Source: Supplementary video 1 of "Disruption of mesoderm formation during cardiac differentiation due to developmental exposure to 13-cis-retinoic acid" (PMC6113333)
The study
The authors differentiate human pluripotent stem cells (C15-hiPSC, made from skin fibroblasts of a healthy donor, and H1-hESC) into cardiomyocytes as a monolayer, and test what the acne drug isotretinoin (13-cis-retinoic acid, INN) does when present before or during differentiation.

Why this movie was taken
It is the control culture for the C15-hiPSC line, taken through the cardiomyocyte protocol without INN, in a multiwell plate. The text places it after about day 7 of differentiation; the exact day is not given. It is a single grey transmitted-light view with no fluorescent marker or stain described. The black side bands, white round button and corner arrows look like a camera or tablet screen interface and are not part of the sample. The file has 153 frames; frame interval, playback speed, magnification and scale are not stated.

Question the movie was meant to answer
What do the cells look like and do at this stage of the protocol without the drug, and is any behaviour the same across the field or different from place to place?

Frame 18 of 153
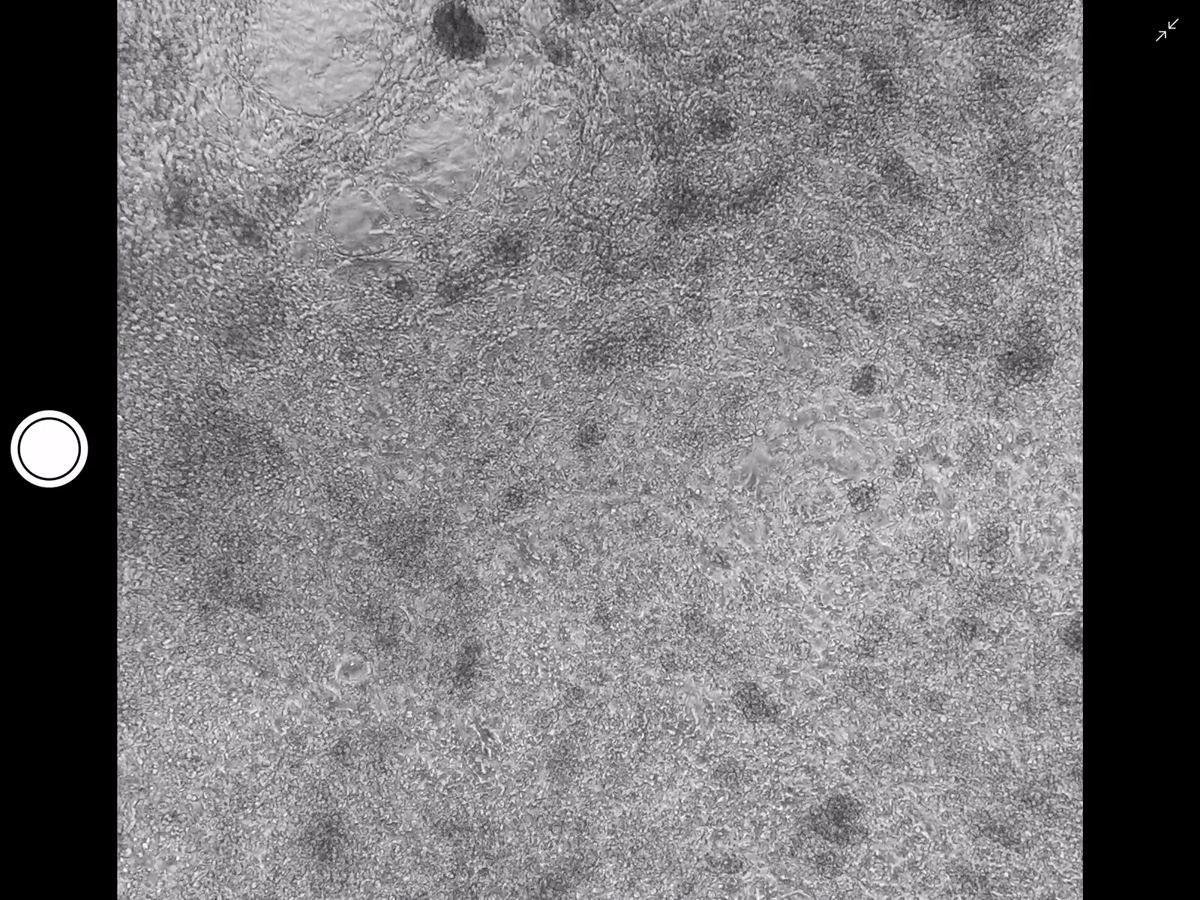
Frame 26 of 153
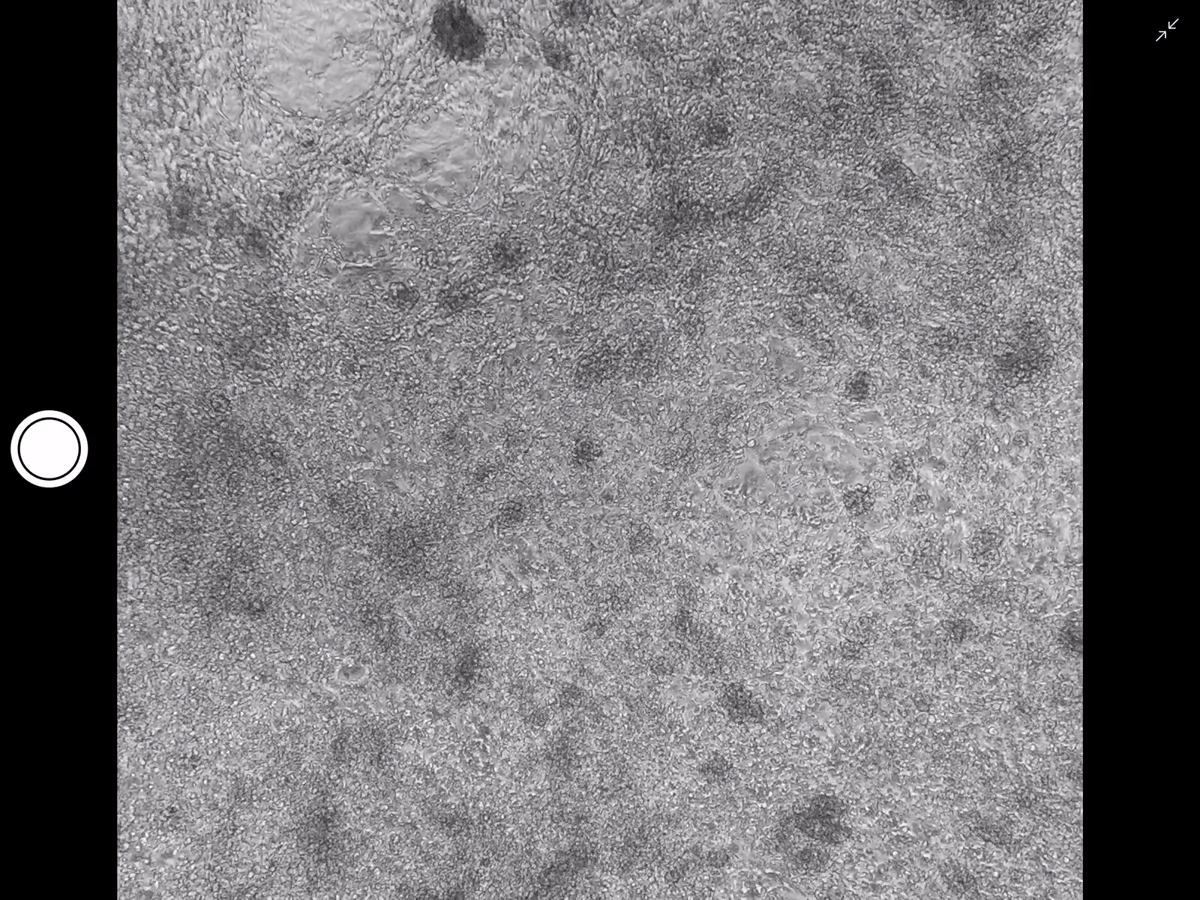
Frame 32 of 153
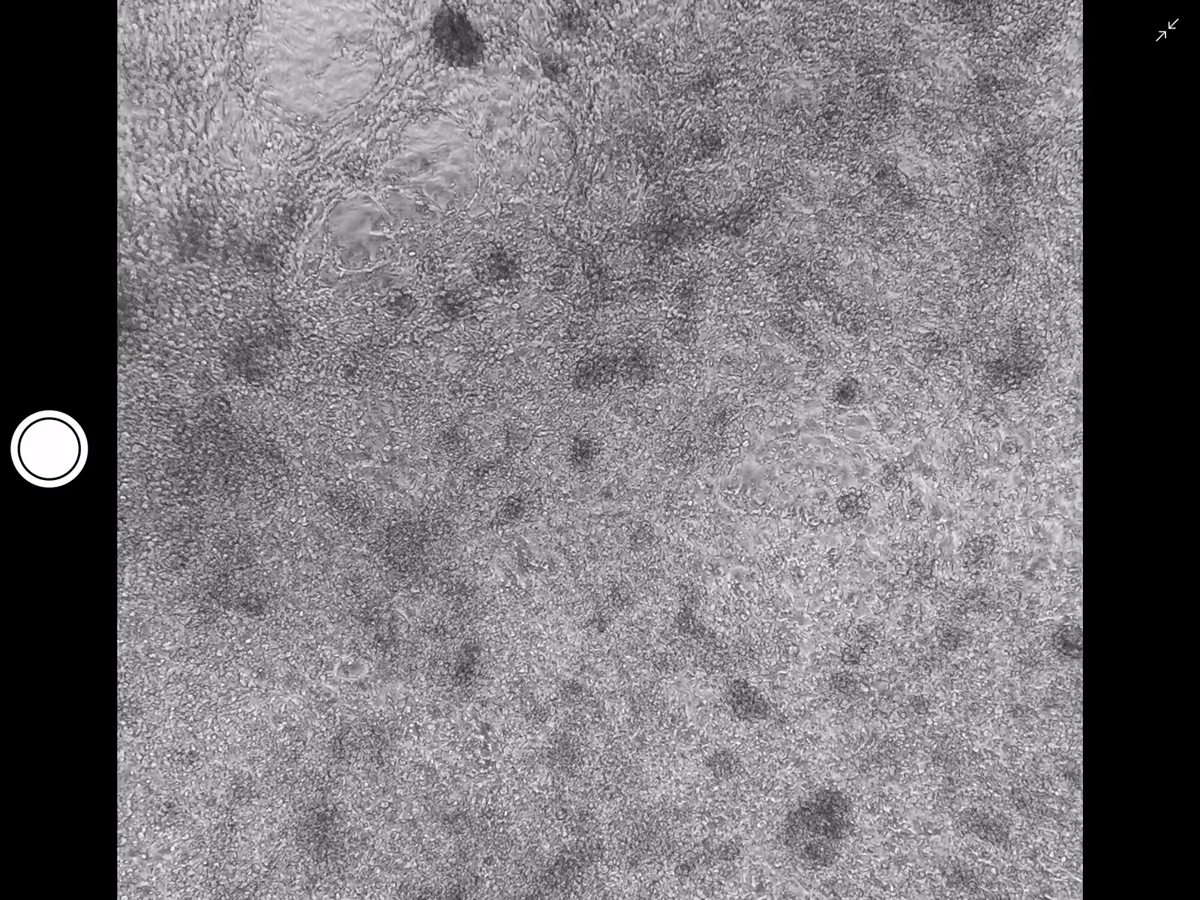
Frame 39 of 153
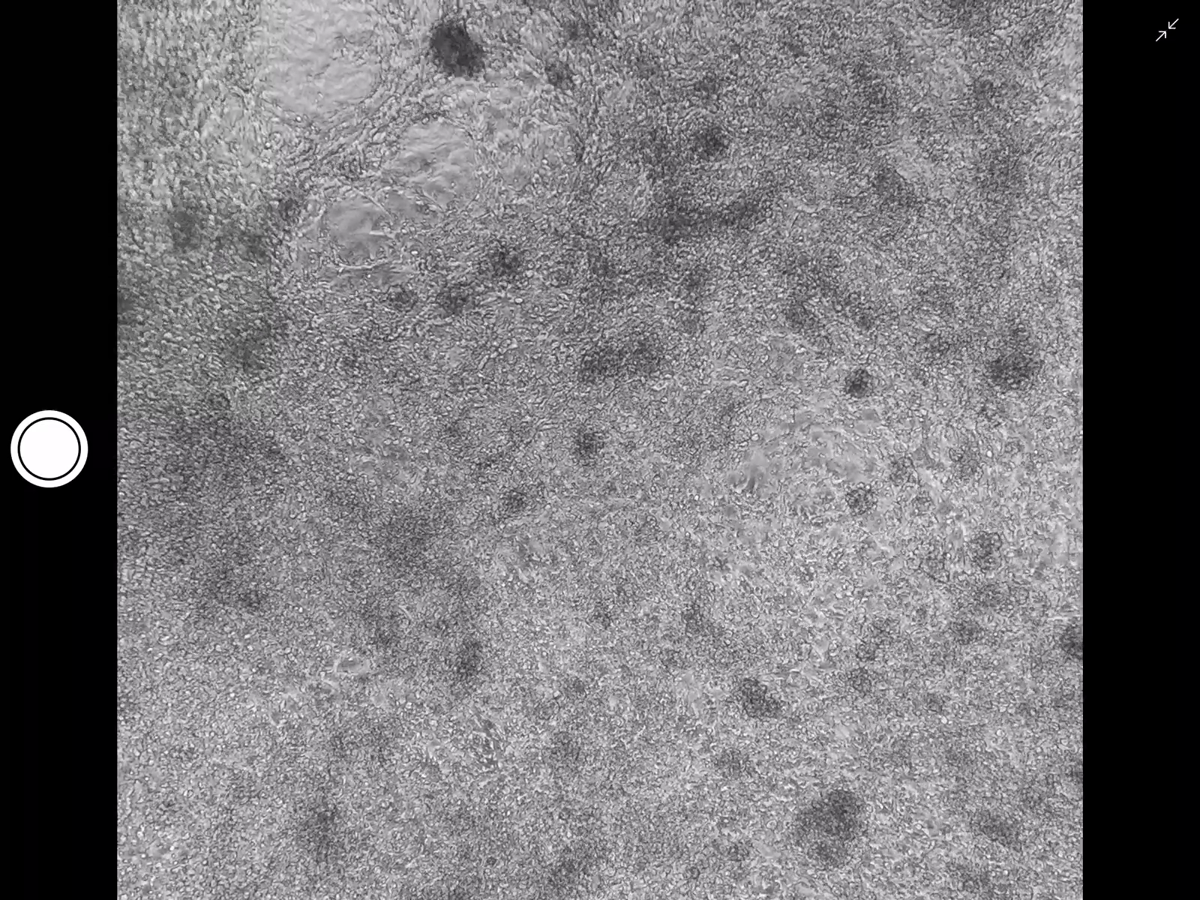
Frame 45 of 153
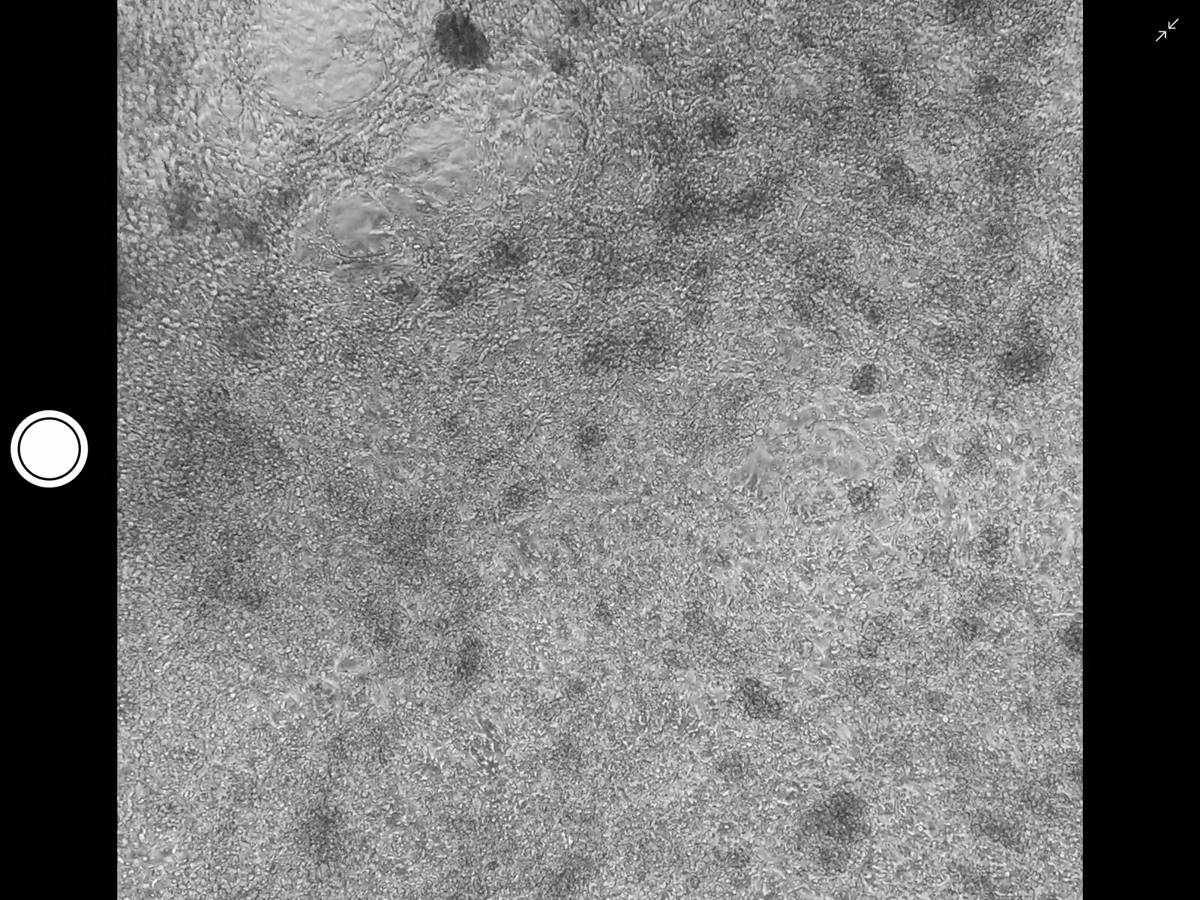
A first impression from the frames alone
One contraction takes about two-thirds of the beat cycle to cross a single microscope field. Seen: far-edge shortening starts near frames 15, 49, 84 and 119, and the last regions shorten about 22-24 frames later in a cycle of about 35. This ratio does not depend on playback speed if frames are evenly spaced. Known: well-coupled cardiomyocyte monolayers usually conduct fast enough that one field appears to twitch almost together, whereas early embryonic heart muscle conducts much more slowly. Inference: if the field is millimetre-sized and the beat rate ordinary, conduction here is very slow. Sparse gap junctions, low sodium current, a mixed cell population or a stretch-assisted wave could each cause this. Scale and frame interval are missing, so the speed is not measured.

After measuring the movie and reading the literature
Each heartbeat crawls across the young heart-cell sheet
In one dish of newly formed human heart cells, all four beats filmed began near one edge of the view and crawled across it as a narrow band of shortening, taking roughly three-quarters of the time between beats to reach the far corner.

Speed in centimetres per second cannot be measured here, and no voltage or calcium map exists; what follows is about timing within the beat, in one field.

A well-coupled sheet of heart cells normally looks as if it twitches at once in a low-power view. This untreated, newly beating human sheet does not. I measured where tissue shortens, rather than where it moves, because a contracting patch drags its neighbours. Every 34.5 frames a patch near the bottom, left of centre, begins to shorten; the shortening spreads as an arc, becomes a band moving up and to the right, and dies at the top right about 26 frames later. This happened in 4 of 4 beats, in the one field available. Peak times span 0.76-0.78 of the cycle, or 0.70-0.73 without the extreme 5%; onset times give 0.75. A stricter selection of sites gives 0.59-0.73. The first reader's two-thirds stands.

The sweep is unlikely to be mechanical lag. Any one spot shortens for about five frames, and early areas are re-lengthening when late areas shorten. A synthetic simultaneous twitch gave no spread in the same code, and imposed waves at two speeds were recovered. A point source inside the view fits better than a plane wave, although a larger loop outside the view is not excluded.

Not shown are the absolute speed and the cause. Assuming about 30 frames per second and 1-2 micrometres per pixel, speed would be 0.1-0.2 cm/s. Day-6 controls have troponin-positive cells in patches (Supplementary Figure 1), which would slow conduction, and tissue just ahead of the front is stretched, but any slow wave would do that.

The other movies narrow the claim. None of the 3 shows the same single long sweep. Two of 3 spread over more than half their cycle: one H1 culture sweeps across 0.57, and the H1 control fills 0.85 with out-of-phase, circulating-looking domains. The third, drug-pretreated and from the same line as this movie, is nearly together (0.31). Its local speed estimate equals this movie's (39 and 38 px/frame), so that noisy measure cannot rank them. With one field each, no drug effect can be drawn.

Keyword searches of the source found only that the cells beat. Slow spontaneous waves in human stem-cell-derived heart cells are in print: one calibrated chip conducted at 1.4 cm/s while others were synchronous (PMC13628578); early chick hearts conduct at about 0.5-1.3 cm/s (PMC5715694). This is a clear, unreported and possibly extreme example of a known behaviour, worth a calibrated voltage map, not a new phenomenon by itself.

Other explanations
1. Near-simultaneous activation with mechanical lag or varied excitation-contraction delay. For: PMC7511828 saw contraction order depart from electrical order; no electrical map here. Against: local twitch 5 frames, spread 26, ordered as one smooth front in 4 of 4 beats. 4%. 2. Passive pulling mistaken for activation. For: tissue ahead of the front is stretched and moves early at the top. Against: pulling stretches, and timing was taken from shortening. 2%. 3. Stretch-assisted propagation. For: stretch precedes shortening (median of the largest pre-peak rates +0.0027 against -0.019 per frame). Against: any slow contraction wave does this. Untested; about 10% as contributor. 4. One turn of a re-entrant circuit outside the view. For: only about 6-7 frames separate the last site from the next start; video 2 has circulating-looking phase. Against: fitted point source lies inside the view. About 15%; still a slow wave. 5. Larger field than assumed, or slowed playback, makes an ordinary speed look slow. Playback cannot alter the cycle ratio; a field several millimetres wide would weaken the anomaly. About 30%. 6. Camera drift, repeated frames or flow-code artefact: contradicted by beat repeats and synthetic controls. <1%. Items 3-5 are not exclusive.

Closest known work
Nearest: PMC13628578 (passages opened): hiPSC-cardiomyocyte chips up to about 1.5 mm, some beating together (>10 cm/s), one with a slow travelling wave of 1.4 cm/s; beat rates 0.6-1.0 Hz. Same: slow spontaneous travelling wave in human cells, variation between cultures. Differs: calibrated voltage dye; by my arithmetic that wave takes only about 0.06-0.11 of a cycle. What is left as new: a wave filling about 0.75 of a cycle in one field at first beating, without calibrated speed. PMC7511828 (passages opened): motion vectors plus electrodes on 1.365 mm sheets; excitation propagates but spontaneous contraction starts at several sites. PMC7210299 (passages opened): calcium waves and conduction velocity by day of differentiation, with instability and possible re-entry; its speed graph was not seen, and could already contain speeds this low. PMC5715694 (review, passages opened): early chick heart about 0.5-1.3 cm/s. PMC6978788 (abstract only): non-cardiomyocytes alter hiPSC-cardiomyocyte electrophysiology. PMC6004038 (abstract only): micro-re-entry from slow conduction in HL1-6 cells.

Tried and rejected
Fixed-reference block matching aliased where displacement exceeded its window, so frame-to-frame flow was used. Displacement onset was not a usable clock: passive pulling moves the upper field early. Cell-spacing estimates for a scale bar failed: the spacing simply followed the filter size. Scale from the camera corner mask was not recoverable. Singularity counts included noise pairs (2 and 3 in the main movie) and were not used as proof of rotors in video 2. Local speed was not used to rank cultures, because videos 1 and 3 give the same value. A drug effect on synchrony was not claimed: one field each.

